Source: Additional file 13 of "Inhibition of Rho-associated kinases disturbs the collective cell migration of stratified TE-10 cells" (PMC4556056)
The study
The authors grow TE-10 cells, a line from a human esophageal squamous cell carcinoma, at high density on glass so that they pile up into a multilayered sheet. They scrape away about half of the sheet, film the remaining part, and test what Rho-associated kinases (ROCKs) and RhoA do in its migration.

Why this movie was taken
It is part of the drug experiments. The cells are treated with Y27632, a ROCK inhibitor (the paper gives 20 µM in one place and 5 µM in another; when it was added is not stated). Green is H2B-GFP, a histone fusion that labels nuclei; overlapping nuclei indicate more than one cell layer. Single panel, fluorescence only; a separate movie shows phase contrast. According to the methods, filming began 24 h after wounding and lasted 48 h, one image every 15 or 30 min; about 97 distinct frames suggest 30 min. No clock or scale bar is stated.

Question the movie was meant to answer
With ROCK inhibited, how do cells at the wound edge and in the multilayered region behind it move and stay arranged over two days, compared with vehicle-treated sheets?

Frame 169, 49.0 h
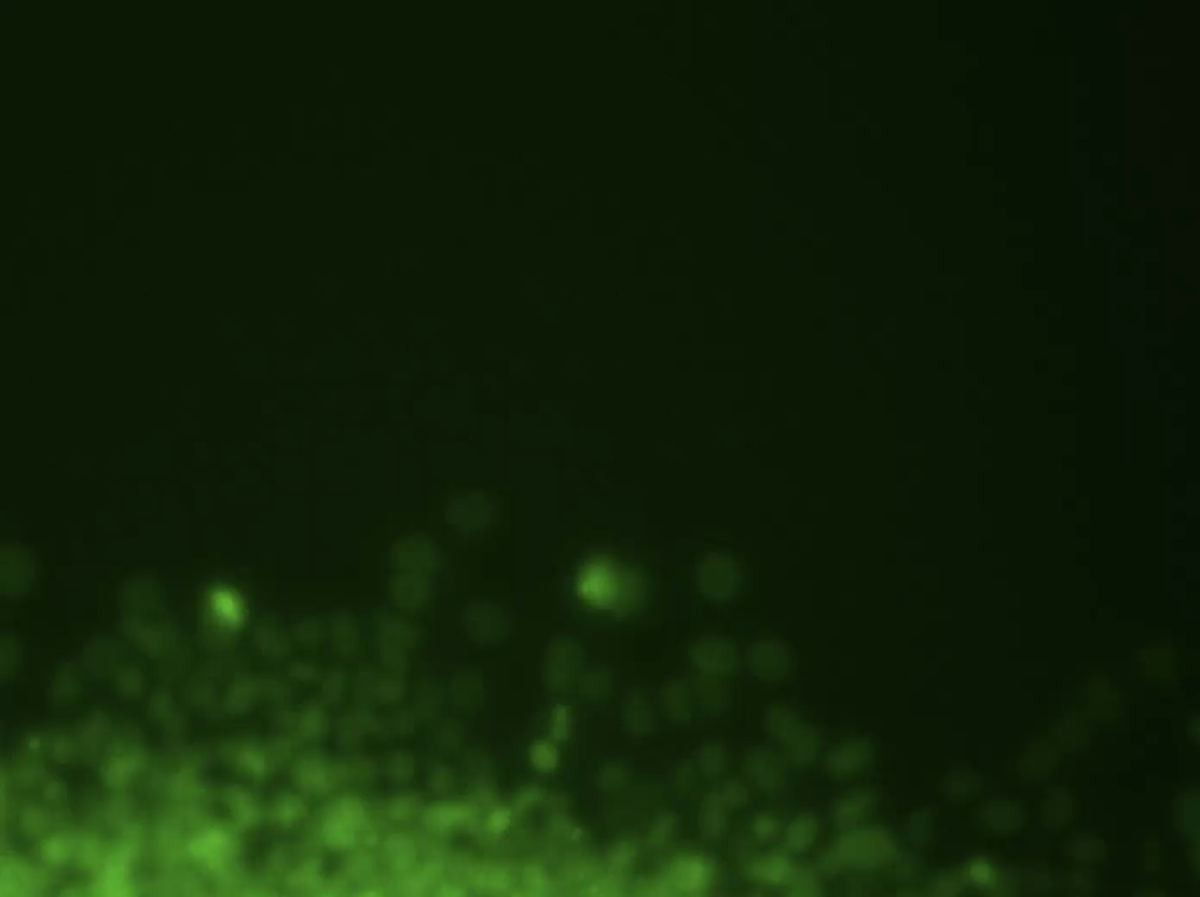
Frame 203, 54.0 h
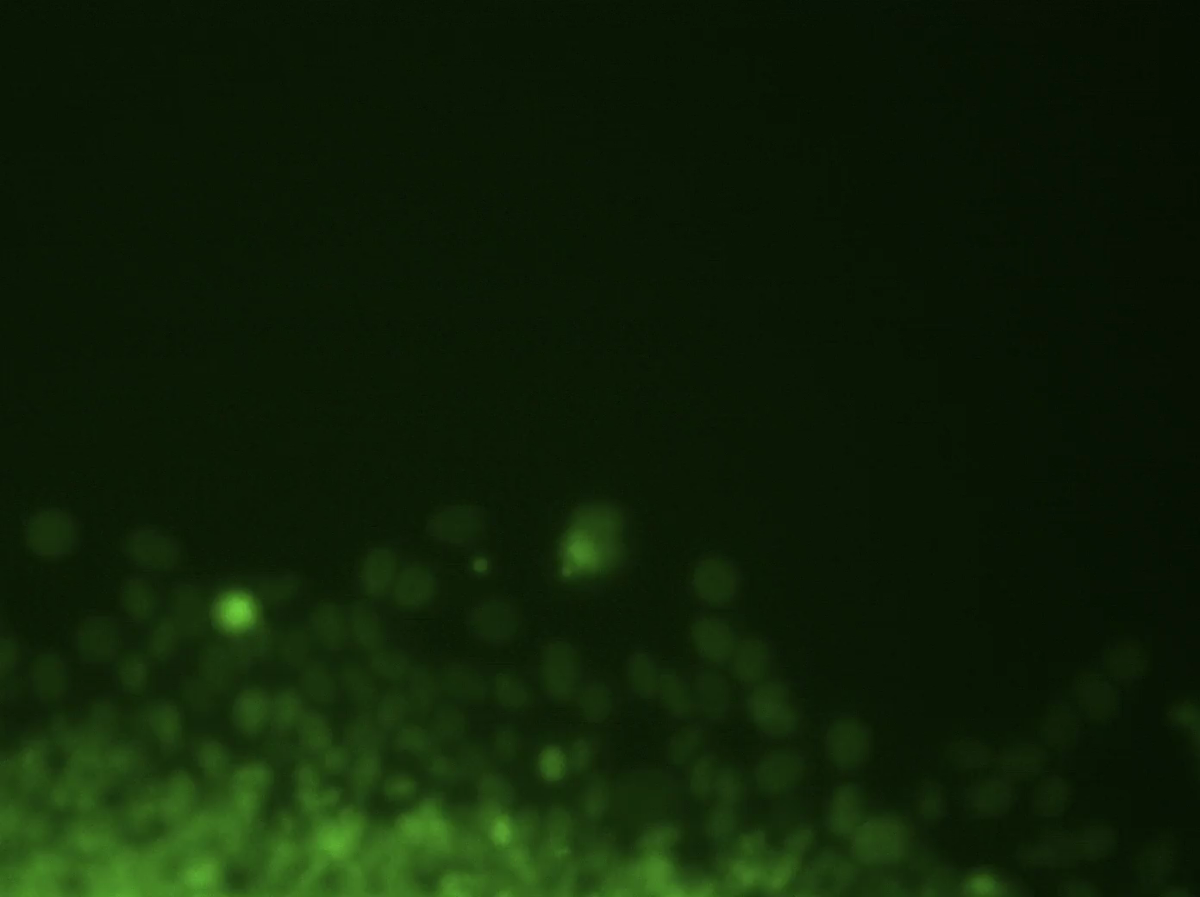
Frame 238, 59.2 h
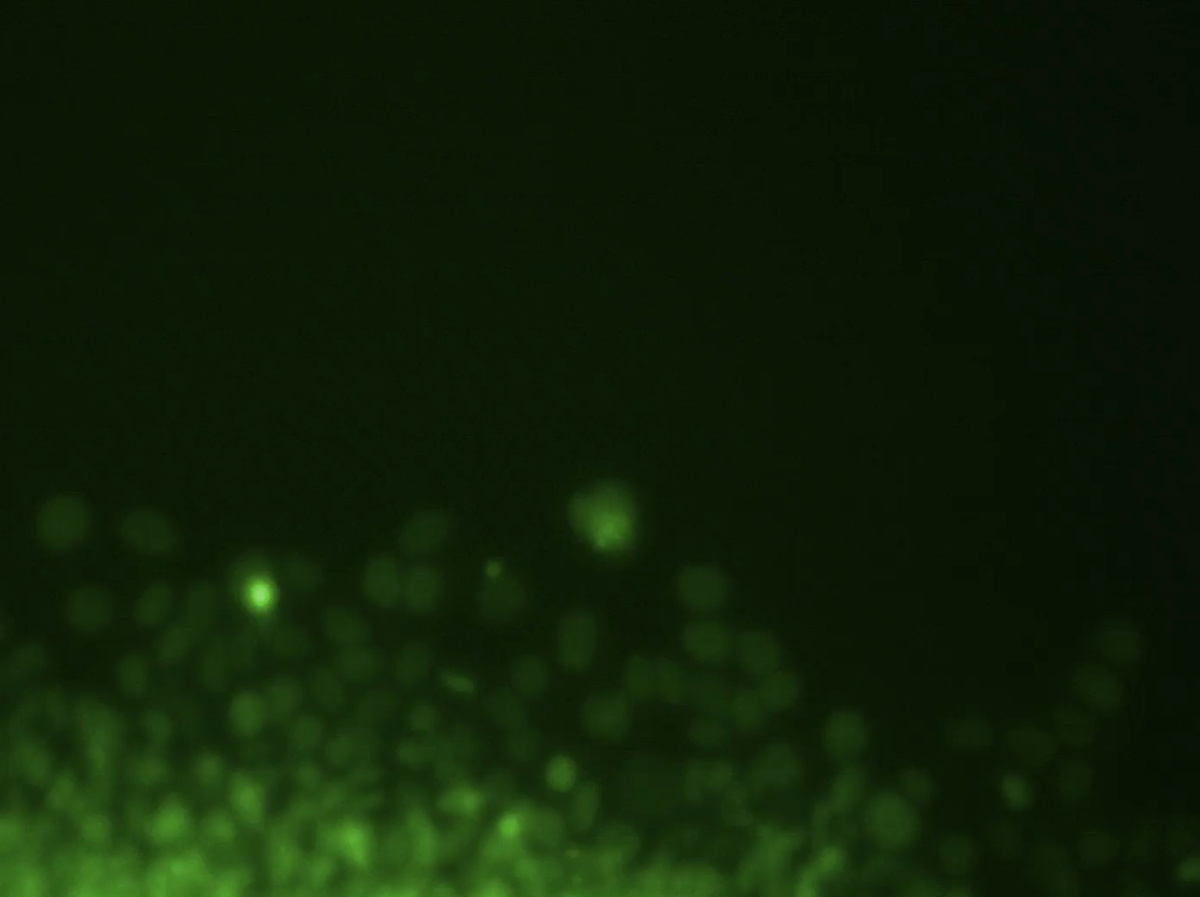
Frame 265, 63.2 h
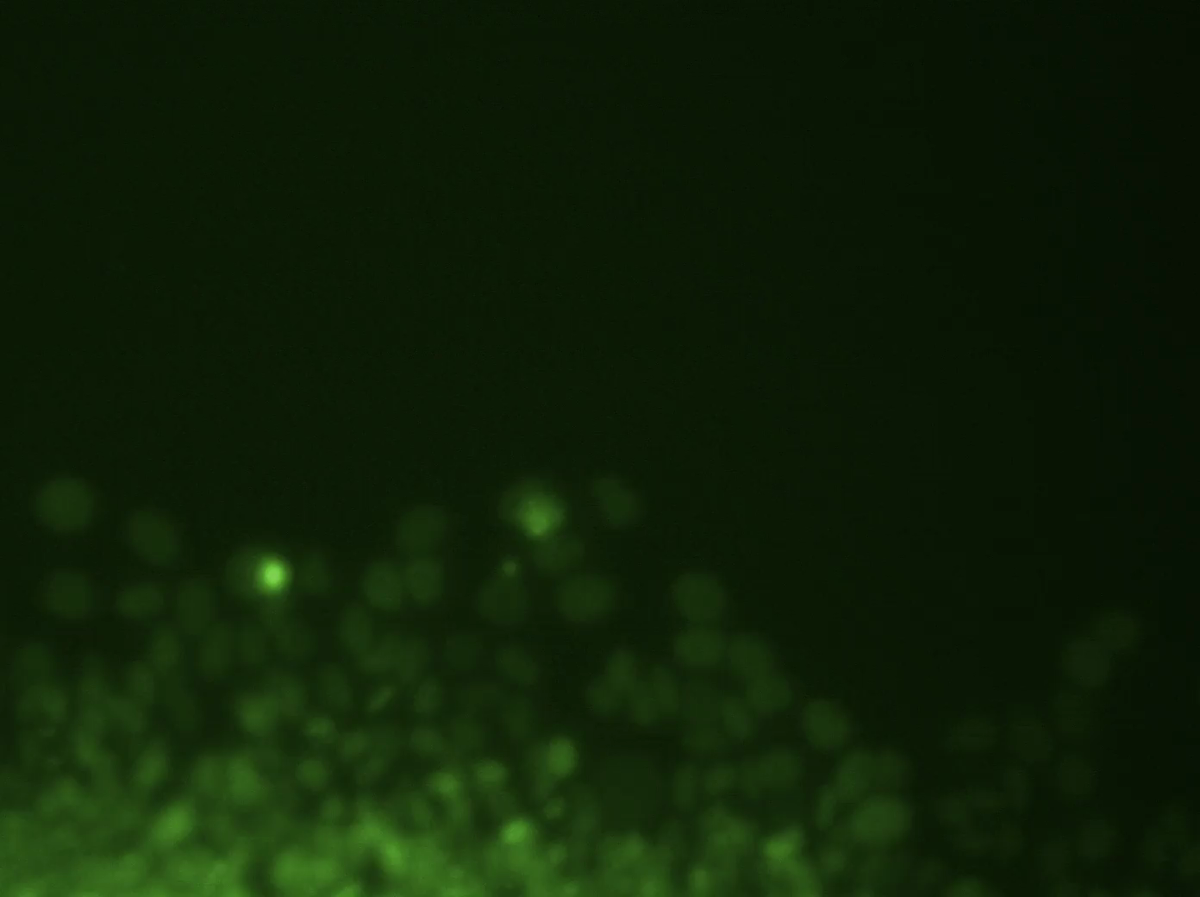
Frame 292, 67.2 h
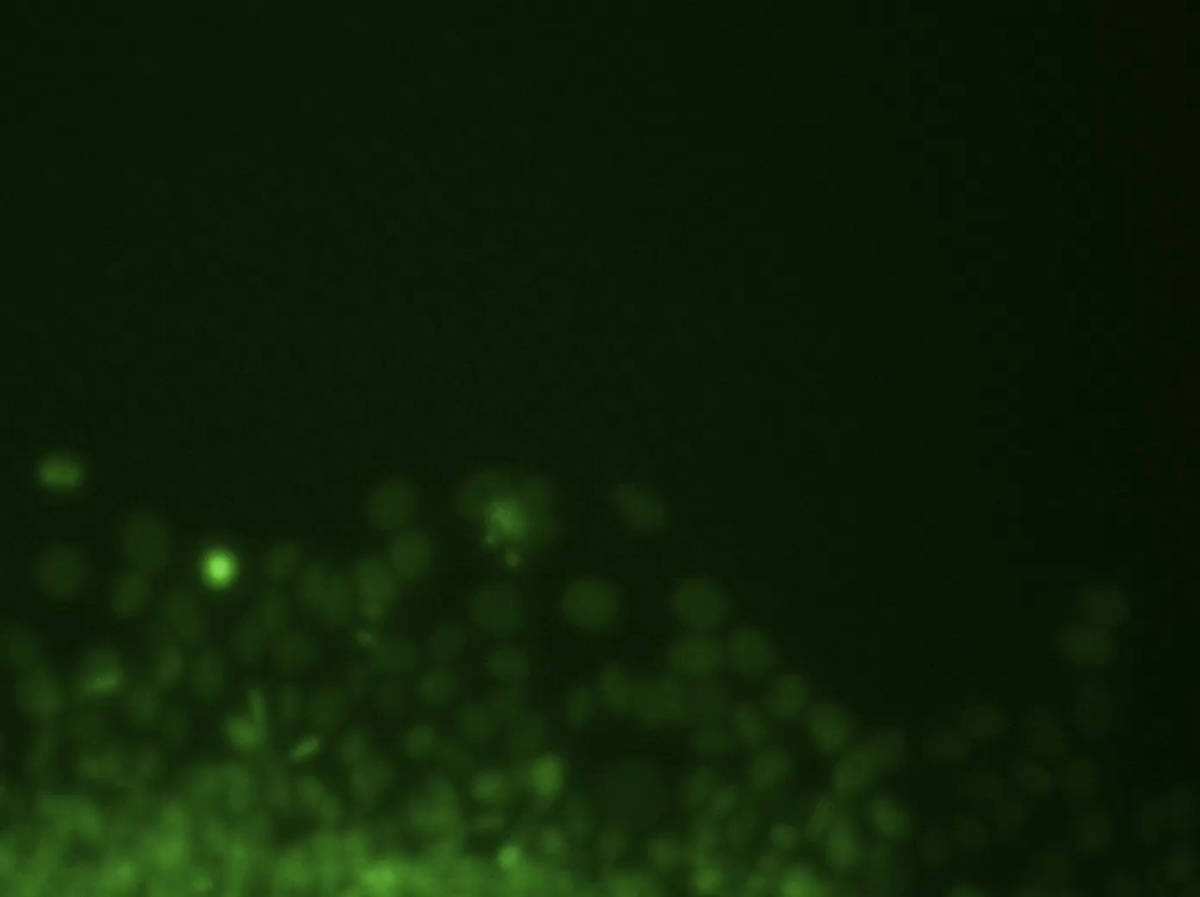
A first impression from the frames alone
A small apoptotic body crosses the fringe quickly, parks for hours, then joins an older debris mass. Seen: a small condensed chromatin body appears in the fringe at 52.7 h. By 54.0 h it is about two nuclear diameters nearer the wound, beside a front nucleus. Living leaders move much less than that in the same interval. It then stays with that nucleus until it joins the central debris mass near 65.9 h. Inference: fast travel followed by a long stop suggests two modes, such as drifting or rolling over the sheet and then capture, or being passed from cell to cell. The later merger means dead material from separate deaths collects at one place, perhaps in one phagocytically active cell or family.

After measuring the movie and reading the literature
Loose dead-cell fragment hops, then sits on cells
In one movie, one small round DNA-bearing fragment, probably from a dead cell, moves about three nuclear widths within about an hour and a half on the migrating sheet and then wanders slowly for about 19 hours, with no sign of being swallowed or of fusing with the older debris clump, which instead comes to it.

This report concerns one fragment in one movie. Three things could not be tested: whether the fragment lies above or inside a cell, whether its source cell died by apoptosis, and what moved it.

When cultured cells die they often break into round pieces, some carrying condensed chromatin. The first reader saw such a piece cross the migrating edge quickly, stay by one nucleus, and join an older debris clump, and suggested capture, cell-to-cell passing or collection by one phagocytic cell.

The fast move is real (1 of 1 body). The fluorescence movie has 95 time points and the phase-contrast movie shows the same field at the same times. In phase, the dot is a bright sphere with a dark halo. It appears at about 52.1 h and then moves 34, 103 and 10 px. Its fluorescence is similar before and after and nothing remains behind. At the largest step, 127 other spots shifted by a median of 1 px, which rules out a stage jump. It also gives no support to a general flow of loose material.

The rest changes. The piece wanders with steps of about 6 px. It stays near the rear nucleus for about eight hours and then separates, with no correlation between their steps. At 65.9 h it is 50 px from the debris mass, and it remains a distinct sphere at the end. Contact came late, mainly because the mass moved about 90 px toward it.

Uptake is unlikely but not excluded. Phase brightness shows no trend over acquisitions 58-91 and the halo persists. Against this, its chromatin fluorescence falls by about 11%; three living nuclei changed by +29%, 0% and -9%, so slow digestion and bleaching cannot be separated. At the last time point it sits at the edge of a cell rounded for division. I infer a loose piece on the sheet, shifted once and then weakly stuck.

No repeat was found in the vehicle or HA1077 movies, but the detector is too weak there for a comparison. Nothing here concerns ROCK inhibition.

The paper does not discuss corpses in the text read, and its figure for this experiment marks none. Additional file 3 shows similar bright bodies at an edge, without comment. Epithelial arms pushing apoptotic targets are known in zebrafish, and apoptotic bodies lying on MDCK sheets are known. What remains is one tracked path. Bright debris near a nucleus in fluorescence alone does not show uptake.

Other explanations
1. Living cells push or carry it (epithelial arms, surface flow). For: known in zebrafish; its first steps head toward the wound edge; no bulk flow is seen. Against: no protrusion is seen touching it; 1 event. About 15%.

2. Engulfed by the rear cell and carried inside it. For: within 16-35 px of that nucleus for about 8 h; GFP falls about 11%. Against: sharp sphere and halo throughout, no step correlation, later separation. A phase-bright vacuole cannot be excluded without z sections. About 10% for some period.

3. Two different particles at 52.7 and 54.0 h. Against: matching phase and GFP, one vanishes as the other appears, no residue. About 4%.

4. Dead material collected by one phagocytic cell or family. Against: 1 contact only, body still resolved, the mass did most of the moving; chance contact at a crowded front suffices. About 4%.

5. Stage drift, splice or compression artefact. Against: background shift at most 1.5 px and 127 other spots with a median shift of 1.0 px at the same step. Under 1%.

The rivals overlap and do not sum to one.

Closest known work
Nearest opened: PMC13522565 (passages; Nat Commun 2026). Zebrafish epithelial arms push apoptotic targets, which lack their own motility, and disperse them; it credits this to Hoijman et al., Nature 2021, not opened. Same: apoptotic material displaced by or over an epithelium. Differs: protrusions are imaged, targets are at the basal side and cleared by engulfment; here no protrusion and no uptake are seen.

PMC5158079 (passages; PLoS Pathog 2016): extruded apoptotic cells and bodies sit on MDCK monolayers and are taken up by neighbours. Same: fragments on an epithelial sheet. Differs: in the passages read, uptake is shown and travel is not tracked.

PMC6695441 (opening only): phagocytosis by normal tissue cell lines, and long-described in cancer cells. Makes uptake possible, not shown here.

PMC7612538 (opening only): Drosophila macrophages differ in engulfment; bears on the corpse-collecting idea, which is not supported here.

LEFT AS NEW: only one tracked path of one fragment on a TE-10 sheet in Y27632, with no mechanism.

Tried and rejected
Two separate particles: rejected. Stage jump: rejected. Merger with the mass: rejected. Sustained riding on the rear cell: not supported; one-step correlation near zero, five-step 0.17 in x and -0.29 in y. Common drift of loose material: looked for and not found, which weakens the drift version of my own reading. Constant chromatin signal: came out against me, about an 11% fall; a drop at acquisitions 92-94 (3695 against 5730) coincides with overlap by the mass and a nucleus in the background ring and is not interpreted. Hopping spheres in controls: first run returned nothing, loose detector gave mostly clutter, strict one gave 0.15 and 0 spheres per acquisition; three ~150 px steps it lists in the Y27632 movie look like links between different objects (the known body was elsewhere at the first), but only that one was checked. A check and the other literature searches gave no closer match.

